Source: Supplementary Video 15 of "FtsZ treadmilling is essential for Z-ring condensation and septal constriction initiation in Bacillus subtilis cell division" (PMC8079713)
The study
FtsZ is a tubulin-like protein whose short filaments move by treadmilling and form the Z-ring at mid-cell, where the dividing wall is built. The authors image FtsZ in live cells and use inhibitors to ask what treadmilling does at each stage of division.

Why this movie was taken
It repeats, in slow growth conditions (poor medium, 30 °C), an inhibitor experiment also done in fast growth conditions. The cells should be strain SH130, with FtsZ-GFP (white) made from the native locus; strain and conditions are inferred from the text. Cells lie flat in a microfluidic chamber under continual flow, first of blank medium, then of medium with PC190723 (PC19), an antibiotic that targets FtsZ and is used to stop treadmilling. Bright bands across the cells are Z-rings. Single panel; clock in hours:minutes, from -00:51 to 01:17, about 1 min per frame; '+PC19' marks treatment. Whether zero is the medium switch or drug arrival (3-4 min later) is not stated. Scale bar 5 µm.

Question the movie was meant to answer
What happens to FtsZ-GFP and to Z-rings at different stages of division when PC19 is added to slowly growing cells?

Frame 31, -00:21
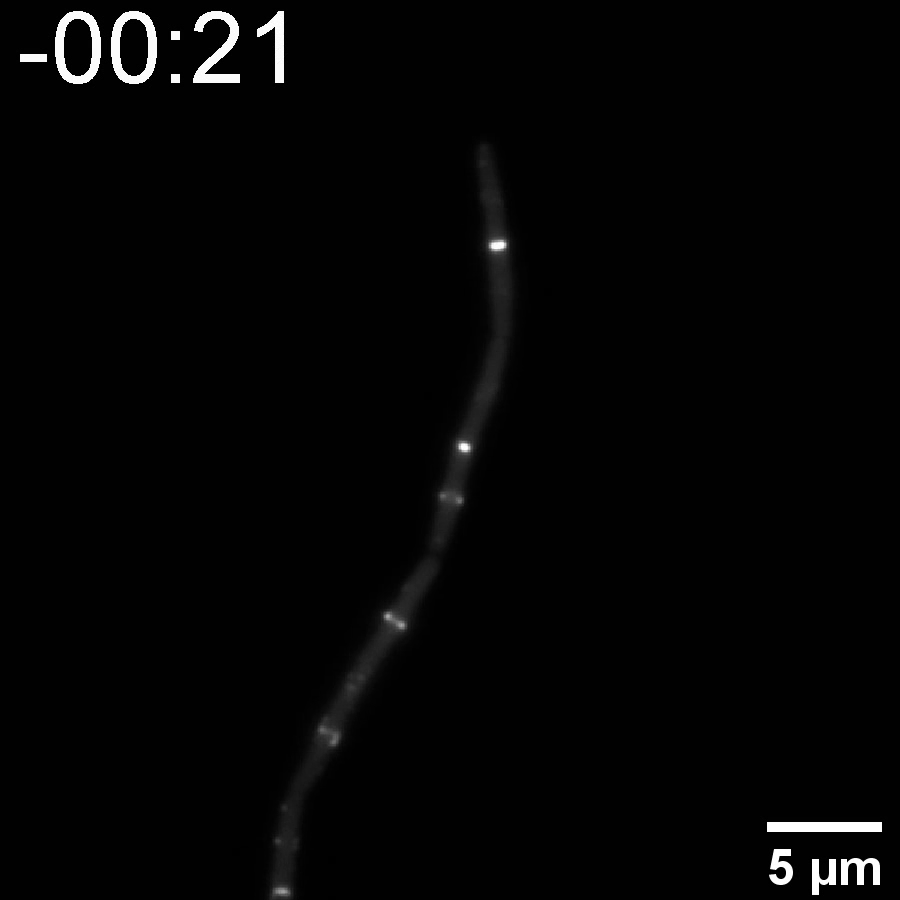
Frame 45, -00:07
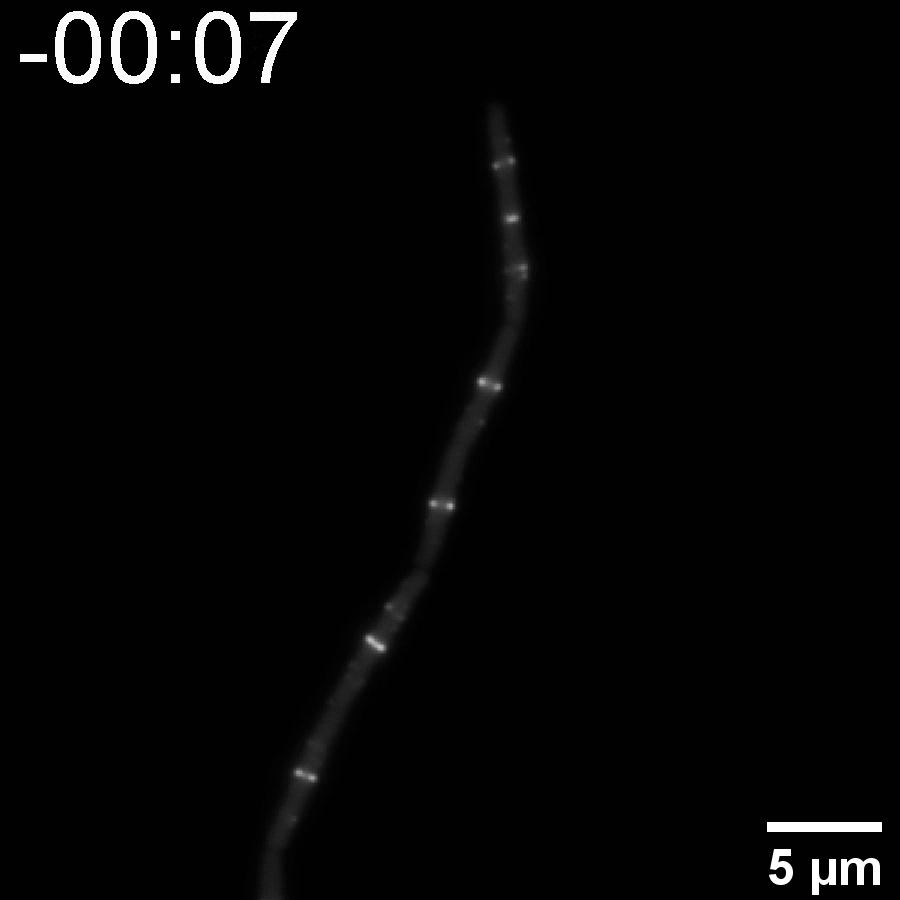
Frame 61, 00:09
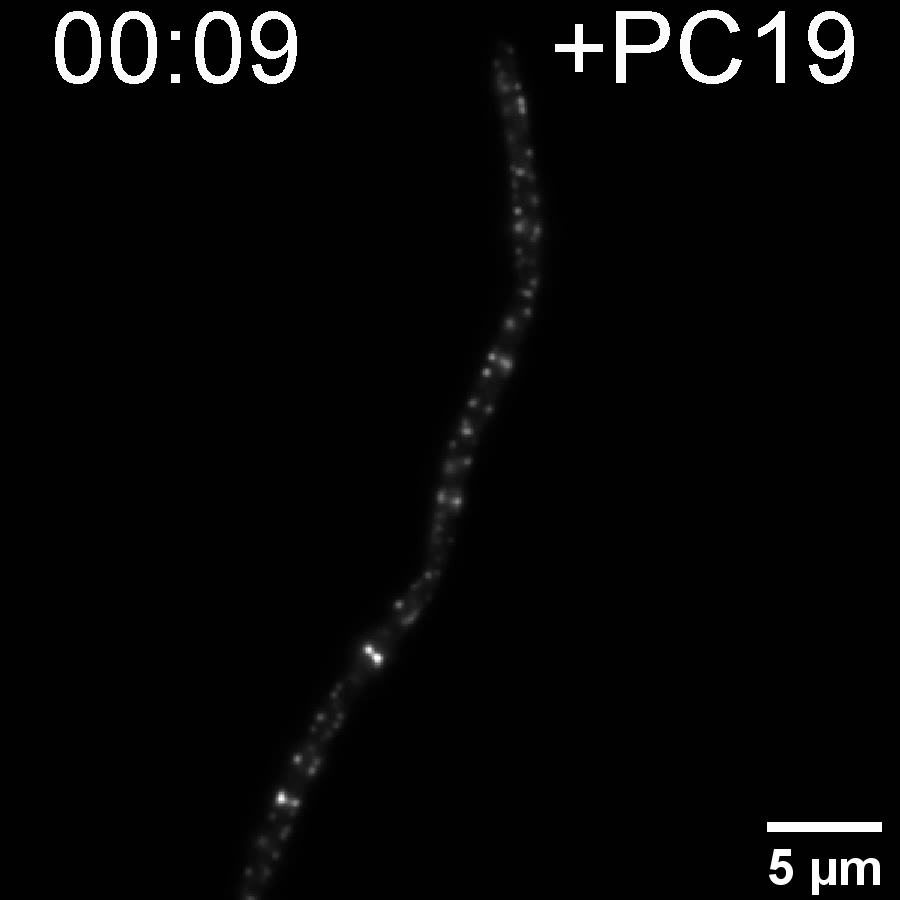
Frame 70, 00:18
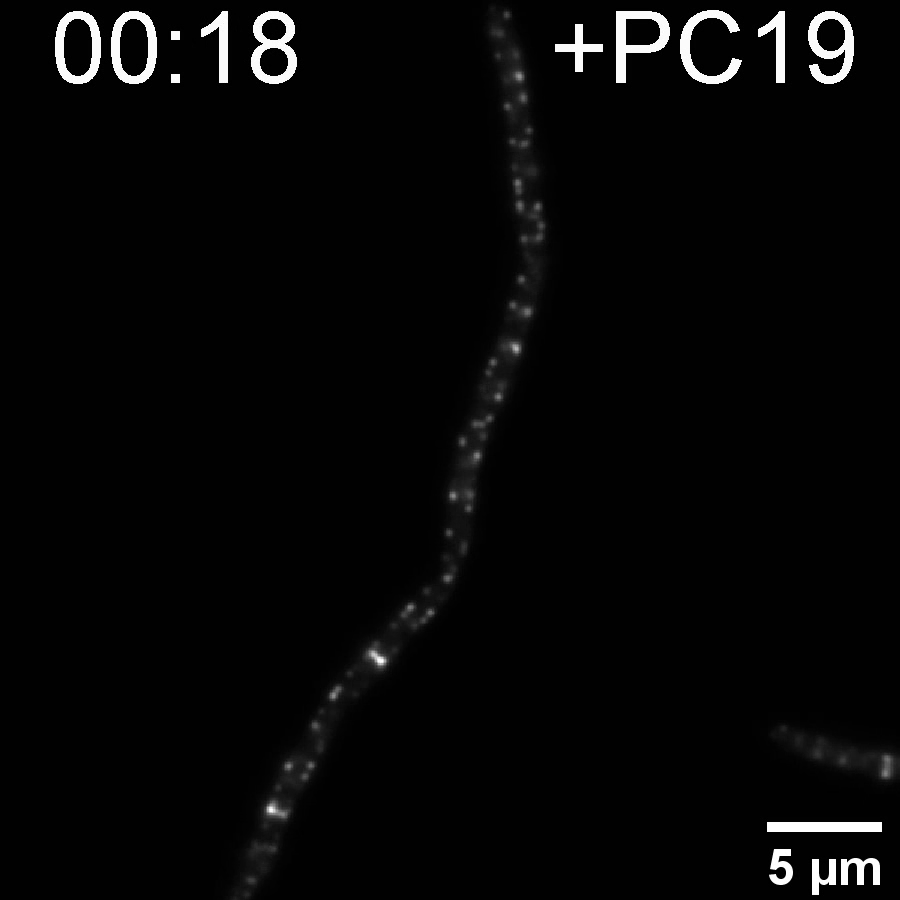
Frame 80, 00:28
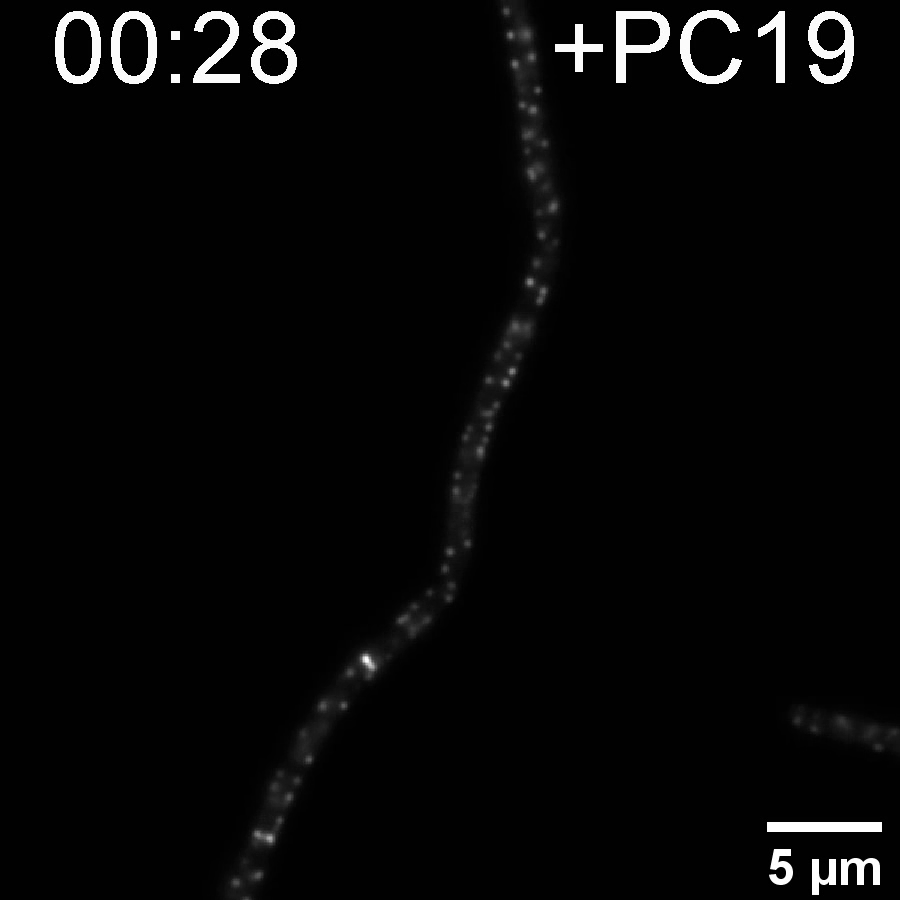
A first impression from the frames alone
Rings that condensed at nearly the same time meet opposite fates under PC19, so time since assembly alone does not set sensitivity. Seen: the second cell's lower-daughter ring is already a two-spot band by about -00:22, close to when both third-cell daughter rings tightened. All three are still condensed at 00:00. Under PC19 the second cell's ring loses its band shape by about 00:14-00:18. The third cell's lower-daughter ring, also not clearly constricted at drug arrival, first gains FtsZ and is still present at 01:17. The notes group the second cell's ring with the 'young' rings, but its visible age is similar. Inference: protection may follow divisome maturation (arrival of septal synthases or crosslinkers), ring FtsZ content, or time since the parental septum closed. The third cell's septum closed several minutes before the second's. FtsZ may also be shared differently in the second cell, whose lagging sister was assembling a ring and whose just-closed septum recaptured FtsZ.

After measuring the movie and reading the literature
Division rings of similar age, different drug fates
In one chain of bacteria, three division rings that became visible within minutes of each other fared differently when an FtsZ-blocking drug arrived: the one that fell apart was thicker and barely narrowing, while the two that kept their place were tighter and narrower, in line with the stage rule the source paper already reports.

What cannot be tested comes first: the synthase PBP2B is not imaged here, and in this chain the more advanced rings are also those condensed longest. The movie cannot say whether stage or condensation age decides a ring's fate.

What is seen: three of three named rings first become bands at -26 to -20 min. After PC19 the second cell's ring falls from about 20k to 11k units by 12-18 min and 7k by 24-30 min, while both third-cell rings rise to about 33-34k at 6-12 min. Of those two kept rings one closes; the other is still a band at 01:17.

The rings were not in one state when the drug arrived. The lost ring stayed at about 400-450 nm and fell stably below the paper's 400 nm limit only about 4 min before the drug, against -25 and -19 min for the others; with a 500 nm limit this difference disappears. At drug arrival it was 395 nm thick with relative diameter 0.96; the kept rings were 326 nm and 0.83, 343 nm and 0.90. With the lagging sister added, two of two rings at 0.90 or less kept their band and two of two at 0.96 or more lost it. FtsZ amount did not separate them.

Several measurements go against a clean stage reading. The lost ring was just inside the mature class and was itself narrowing slightly; its slope interval overlaps that of the lower kept ring. The lagging sister, the least constricted, held its signal longer than the lost ring. Age under 400 nm orders all four rings. Both lost rings are in one cell and both kept rings in another, so a cell-level cause stays open.

The stage reading is preferred because of the paper's own numbers. In this slow-growth experiment 90% of 83 constricting rings continue, against 8% of 83 mature and 10% of 51 nascent. Condensation precedes constriction by a widely scattered time. Mature rings with opposite fates are shown and sorted by PBP2B, with FtsZ amount a weak predictor. One author-chosen pair, in Videos 11 and 12, has similar recent onset and opposite fates. ADEP work in the same species, opened in part, draws the same line at PBP2b arrival.

So the inference that maturation matters is already in the source paper; the claim that age does not is supported here only for age since first appearance, in three rings. What is left is a single ring held, or very slowly narrowing, for over an hour. Suppl. Figs 13 and 22 were not opened as images.

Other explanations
(1) Time since full condensation (under 400 nm) is enough. It fits 4 of 4 rings here: kept -25 and -19, lost -6 and -4 min, even the slower loss of 2U. Against: at 500 nm 2L (-22) is older than 3L (-20); the Video 11/12 pair, n=1, goes the other way by 3 min; Suppl. Fig. 4b scatter means age and stage can part. About 40% as sufficient for this movie; it overlaps with the stage account, so the figures do not add to 100.
(2) Ring FtsZ content. Against: 2L 19.4k is not below 3L 18.2k, and in the fast-growth pair the closing ring had the lower contrast at 0. For: the one ring that closed, 3U, was brightest (22.5k), and the paper finds a weak correlation. About 8%.
(3) Time since the parental septum closed. The last dot is about -22 min in the third cell, and about -17 in the second; fits, but n=2 cells, not separable from stage. About 10% as an independent cause.
(4) FtsZ sharing within the second cell. Both second-cell rings lost their bands and both third-cell rings kept theirs, so a cell-level cause is not excluded. No whole-cell FtsZ budget was measured. About 15%.
(5) Focus, drift or uneven drug arrival. Foci appear along the chain at frame 53 and mean field intensity is steady at 2.8-2.9. Under 3%.

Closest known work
PMC8079713 (source, opened, read in part): same experiment; reports opposite fates among mature rings and ties them to PBP2B arrival. Left as new: only an explicit same-chain comparison by ring age, which this movie cannot decide.
PMC7921118 (opened, passages): nearest other paper. B. subtilis under ADEP; early rings disintegrate, progressed ones finish, divided by PBP2b arrival, in the same cell or immediate daughters. Differs in drug; no age comparison in the passages read.
PMC10994846 (opened, passages): S. aureus; PC190723 blocks initiation, not ongoing constriction; the paper attributes the switch to MurJ arrival from earlier work.
PMC9426451 (not opened; start of abstract): E. coli lag between Z-ring and constriction, ended by FtsN arrival.

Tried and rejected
First tracker jumped to neighbouring foci and was replaced by a tighter one, stopped at frame 96; late 3U and 3L from hand seeds, where single-frame fits scatter widely (3U 533, 1, 393 nm; 3L 666 nm at 01:17 with unequal spots). Half-maximum width was too coarse. 2L values after about 30 min and 2U after about 36 min include nearby foci and were not used. Diameters from Videos 11 and 12 before about 8 min hit the fit bound; thickness there uses the best of many angles and is less secure. Topmost-cell rings, other rings in Videos 11 and 12, and a whole-cell FtsZ budget were not measured.

